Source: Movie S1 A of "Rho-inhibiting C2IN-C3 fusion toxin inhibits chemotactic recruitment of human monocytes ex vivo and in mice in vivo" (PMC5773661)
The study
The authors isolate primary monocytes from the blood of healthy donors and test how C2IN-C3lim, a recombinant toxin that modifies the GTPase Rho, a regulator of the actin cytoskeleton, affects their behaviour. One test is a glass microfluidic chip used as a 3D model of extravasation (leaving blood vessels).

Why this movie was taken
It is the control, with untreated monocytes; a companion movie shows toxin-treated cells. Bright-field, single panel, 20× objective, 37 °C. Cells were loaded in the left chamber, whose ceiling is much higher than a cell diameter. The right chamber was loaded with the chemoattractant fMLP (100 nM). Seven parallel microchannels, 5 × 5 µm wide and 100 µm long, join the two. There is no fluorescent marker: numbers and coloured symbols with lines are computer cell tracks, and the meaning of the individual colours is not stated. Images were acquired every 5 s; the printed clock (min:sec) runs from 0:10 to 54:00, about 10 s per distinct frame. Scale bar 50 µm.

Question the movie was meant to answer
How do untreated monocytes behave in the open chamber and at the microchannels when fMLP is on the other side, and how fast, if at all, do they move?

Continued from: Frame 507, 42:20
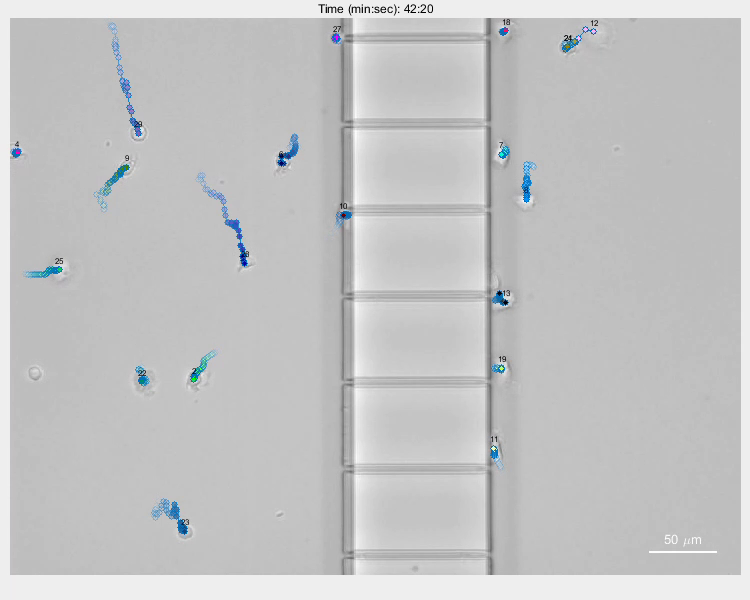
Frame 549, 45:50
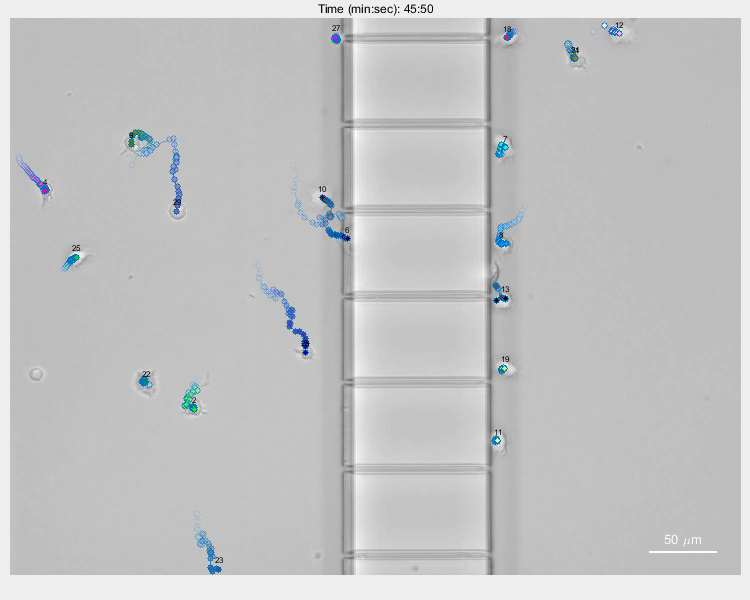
Monocyte contacts now interrupt both drifting and crawling. Cell 6 abandons its heading and, from 42:50 to 43:30, shifts about 36 µm with the drift of 28 and 29. At over 50 µm/min, it has probably lost its grip and been carried. It then slows and meets 10 near the third channel by 44:10. The two separate, one toward the wall between channels and one back into the chamber. Their labels may have swapped, and neither visibly enters, so reaching a mouth does not ensure entry.

Cell 4, almost stationary until now, polarises at about 43:00 and follows its process for about 35 µm at 10 µm/min, so motility can switch on late in individual cells. Rounded 29 bumps into 9, slips past, then drifts on at about 35 µm/min. Cell 9 stays attached, then turns away from the channels with branched processes, possibly repolarising after contact. Cell 2 also extends several processes and creeps about 6 µm/min, as if competing fronts slow it.

Beyond the exits, the fourth channel's slow cell has separated from 13 and lies beside it as a distinct body along the wall. Cell 8 returns to the wall at about 11 µm/min, while 11 pulls in its process and rounds up.

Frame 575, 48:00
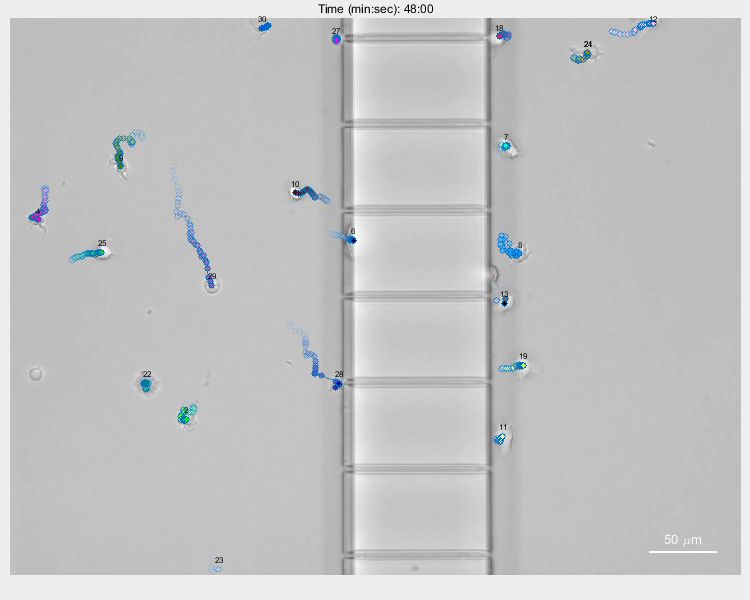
Monocytes past the channels now tend to head deeper into the fMLP chamber: 12 crawls about 29 µm (13 µm/min), 19 leaves the wall at 6-7, and 8 and 24 also move inward. This could reflect residual chemoattractant guidance, but 7, 11, 13 and 18 barely move, so adhesion and polarity probably still differ from cell to cell. The body beside 13 stays against the wall.

On the floor, rounded 29 keeps drifting at about 28 µm/min. Cell 28 first moves similarly, then shifts nearly 20 µm sideways to the fifth channel's mouth between 46:50 and 47:10, without a matching burst in 29. Local suction may have captured it; it then stays outside.

Cell 25 crawls toward the channels (about 9 µm/min), while 10 moves away from them at a similar speed and 6 stays against the wall. Cell 9 resolves its competing processes into one leading front and runs parallel to the wall at about 17 µm/min, consistent with repolarisation, although its new heading roughly matches the drift.

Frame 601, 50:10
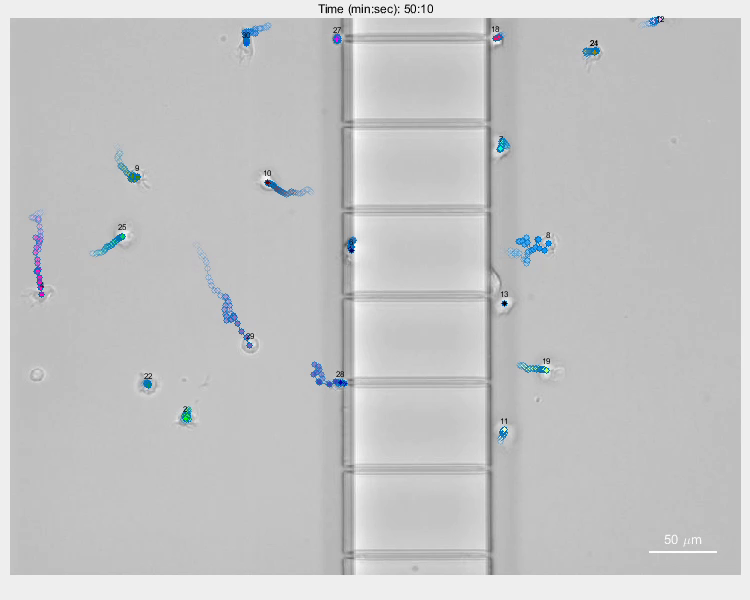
Weak adhesion still leaves some floor monocytes at the mercy of flow, even when they have protrusions. Cell 28 leaves the fifth channel's mouth by 48:50, nearly 20 µm back toward the floor, then returns by 49:30 and stays outside; 29 also slips back briefly around 48:50–49:10. My earlier idea of suction capture therefore looks too strong: any hold was loose, and shuttling flow is likelier. Between 49:50 and 50:10, 29 surges about 25 µm together with cell 4, which covers some 50 µm overall with processes splayed to its sides, while anchored 22 stays put. Cell 4 was crawling behind a leading process a few minutes ago, so it has probably loosened its grip.

Crawlers do not share these bursts. Cell 25 continues obliquely toward the channels (about 9 µm/min) and 10 away from them (about 10). Cell 9 advances roughly 14 µm, then pauses from 49:10 as its long process withdraws and another points toward the channels, probably repolarising.

Past the channels, 19 and 8 continue into the fMLP chamber at about 8 and 11 µm/min, 8 less steadily; 13 and 11 stay near the wall.

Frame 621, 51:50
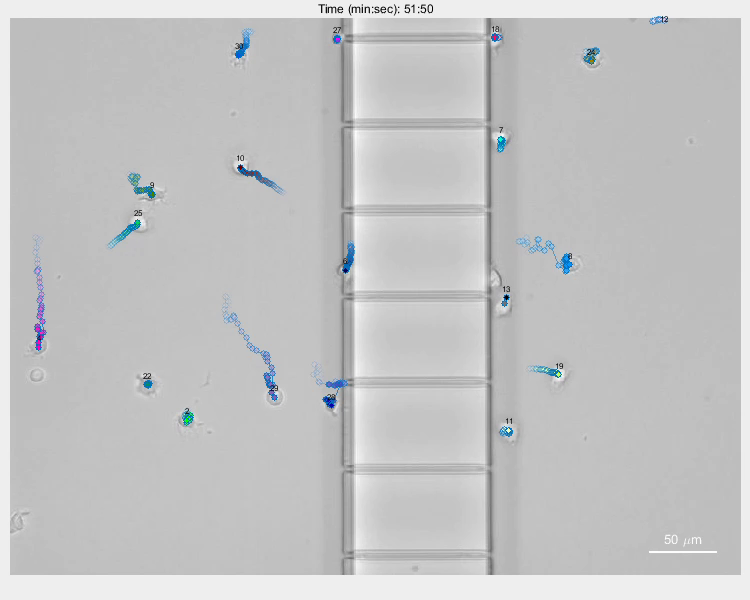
Three floor monocytes have lost their hold to the same pulse, strengthening shared flow. Between 50:50 and 51:00, 28 leaves the fifth channel's mouth, while rounded 29 and process-bearing cell 4 shift the same way, each by roughly 6-13 µm. Cell 28 then stays out, so its brief hold there led to no entry.

Well-gripped cells do not take part: 22 stays anchored, and 10 and 25 crawl smoothly on opposite headings at about 14 and 9 µm/min. Cell 9 now confirms repolarisation: it slides about 8 µm along the wall direction, then after 51:00 turns and follows its process about 10 µm toward the channels. Cell 6 creeps steadily along the wall (about 9 µm/min) past open floor without entering a channel.

In the fMLP chamber, 8 shifts about 20 µm within 20-30 s, too fast for crawling, then nearly stops. Neighbours 19 and 13 do not share it, and its movements do not follow the floor pulses, so local loss of grip is possible. Cell 19 continues inward at about 6 µm/min.

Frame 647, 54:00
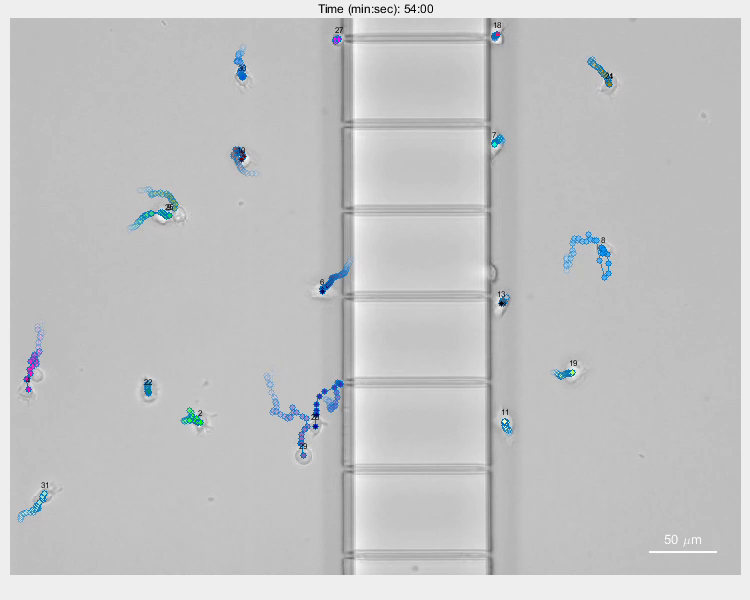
Untreated monocytes end the movie still motile, and contact again interrupts their crawling. Cells 9 and 25 converge and touch by 53:10, then stay together with their processes crowded at the contact, perhaps because each blocks the other's front; their tracks merge, so the final steps are unreliable. Cell 31 crawls about 28 µm (12-13 µm/min) partly toward the channels, whereas 6 leaves the wall at about 10 µm/min and 10 stalls and turns.

Cell 28 touches the fifth mouth again at 52:50-53:10 but is carried off at nearly 50 µm/min. Cells 29 and 4 shift the same way, while 31 crawls against that drift. Cell 4 passes a rounded neighbour that stays put, so roundness alone does not mean weak adhesion.

Past the channels, 24 and 19 move inward (about 14 and 5 µm/min), while 8 shuttles too abruptly for crawling.

Overall, ten untreated monocytes have crossed, with every channel used at least once, often at 5-12 µm/min but with long halts in some. Rounded 27 has sat at the first mouth for over 40 minutes without crossing. Floor cells crawl at similar speeds, but without proven chemotaxis.

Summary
Monocytes crawl by pushing out an actin-rich front, gripping, and contracting to free the rear; in a 5 × 5 µm channel they must also squeeze the whole body. Rac, Cdc42 and Rho-ROCK-myosin roles are known from other work, not visible here. At 0:10 several floor cells were adherent, and stretched cells already occupied channels or sat at mouths. Ten cells crossed, at least one per channel: 18 and 12 were out by 11:40 with 13 and 8 emerging, 7 and 20 followed around 16:40, 21 (which entered from the wall after 10:00) around 22:00, and 11 and 19 around 28:00-29:00 after long halts. A flow-delivered cell entered the fourth channel by 19:20, paused near its exit from about 30:00 to 34:30, and was out by about 41:00. After exit, cells paused at the wall, and some crawled into the fMLP chamber. Floor cells mostly reshaped at first, then crawled persistently from about 20:00 with changing headings; cell 4 started only around 43:00. Shared pulses increasingly carried weakly attached cells while anchored 22 and most crawlers resisted.

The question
The movie answers this partly. It clearly shows that untreated monocytes move in both settings. In channels they travel towards fMLP, often at 5-12 µm/min, with surges to about 20 and halts of up to 15 minutes. On the floor, crawlers average roughly 7-14 µm/min, with bursts near 20 (22:10, 31:40), faster than the mean of about 4 reported for human monocytes on flat surfaces (PMC4848558). Chemotaxis is not shown: floor headings differ, flow is present, most transiting cells were in or beside channels from the start, and there is no no-fMLP control. Tracking marks often ran ahead of the bodies in channels, so speeds there are safer from the bodies. The toxin's effect needs the companion movie.

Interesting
First, reaching a mouth did not ensure entry: 27 sat at one for over 40 minutes, 10 and 28 stayed outside, and no new entry was seen after 19:20. The gradient may have flattened, or these cells may lack polarity. The nucleus is a weaker candidate, since dendritic cells are limited by it only below about 3 µm (PMC4796365). The observation is firm, the cause a guess. A fluorescent tracer with fMLP's diffusion rate, a nuclear dye, and refreshing fMLP late would separate these.

Second, cells halted inside uniform channels. Those in the fifth and sixth stayed parked for many minutes, then set off around 20:00, when floor cells also began to crawl. Rising chemoattractant, warming or adhesion maturing may have released both, or the timing is chance. Crowding may be another brake, as 7 surged once 8 had cleared their exit. The halts are clear, the shared cause uncertain. Imaging actin and calcium with a gradient tracer across several chips would test this.

Third, adhesion differed strongly between neighbours. Cell 22 attached and flattened at 34:50, while 28, and later 4, were carried despite their processes. Integrin activation or monocyte subset may differ. I am confident about shared drift, less about its basis. Calibrated shear, integrin-blocking antibodies and CD14/CD16 labelling would test this.

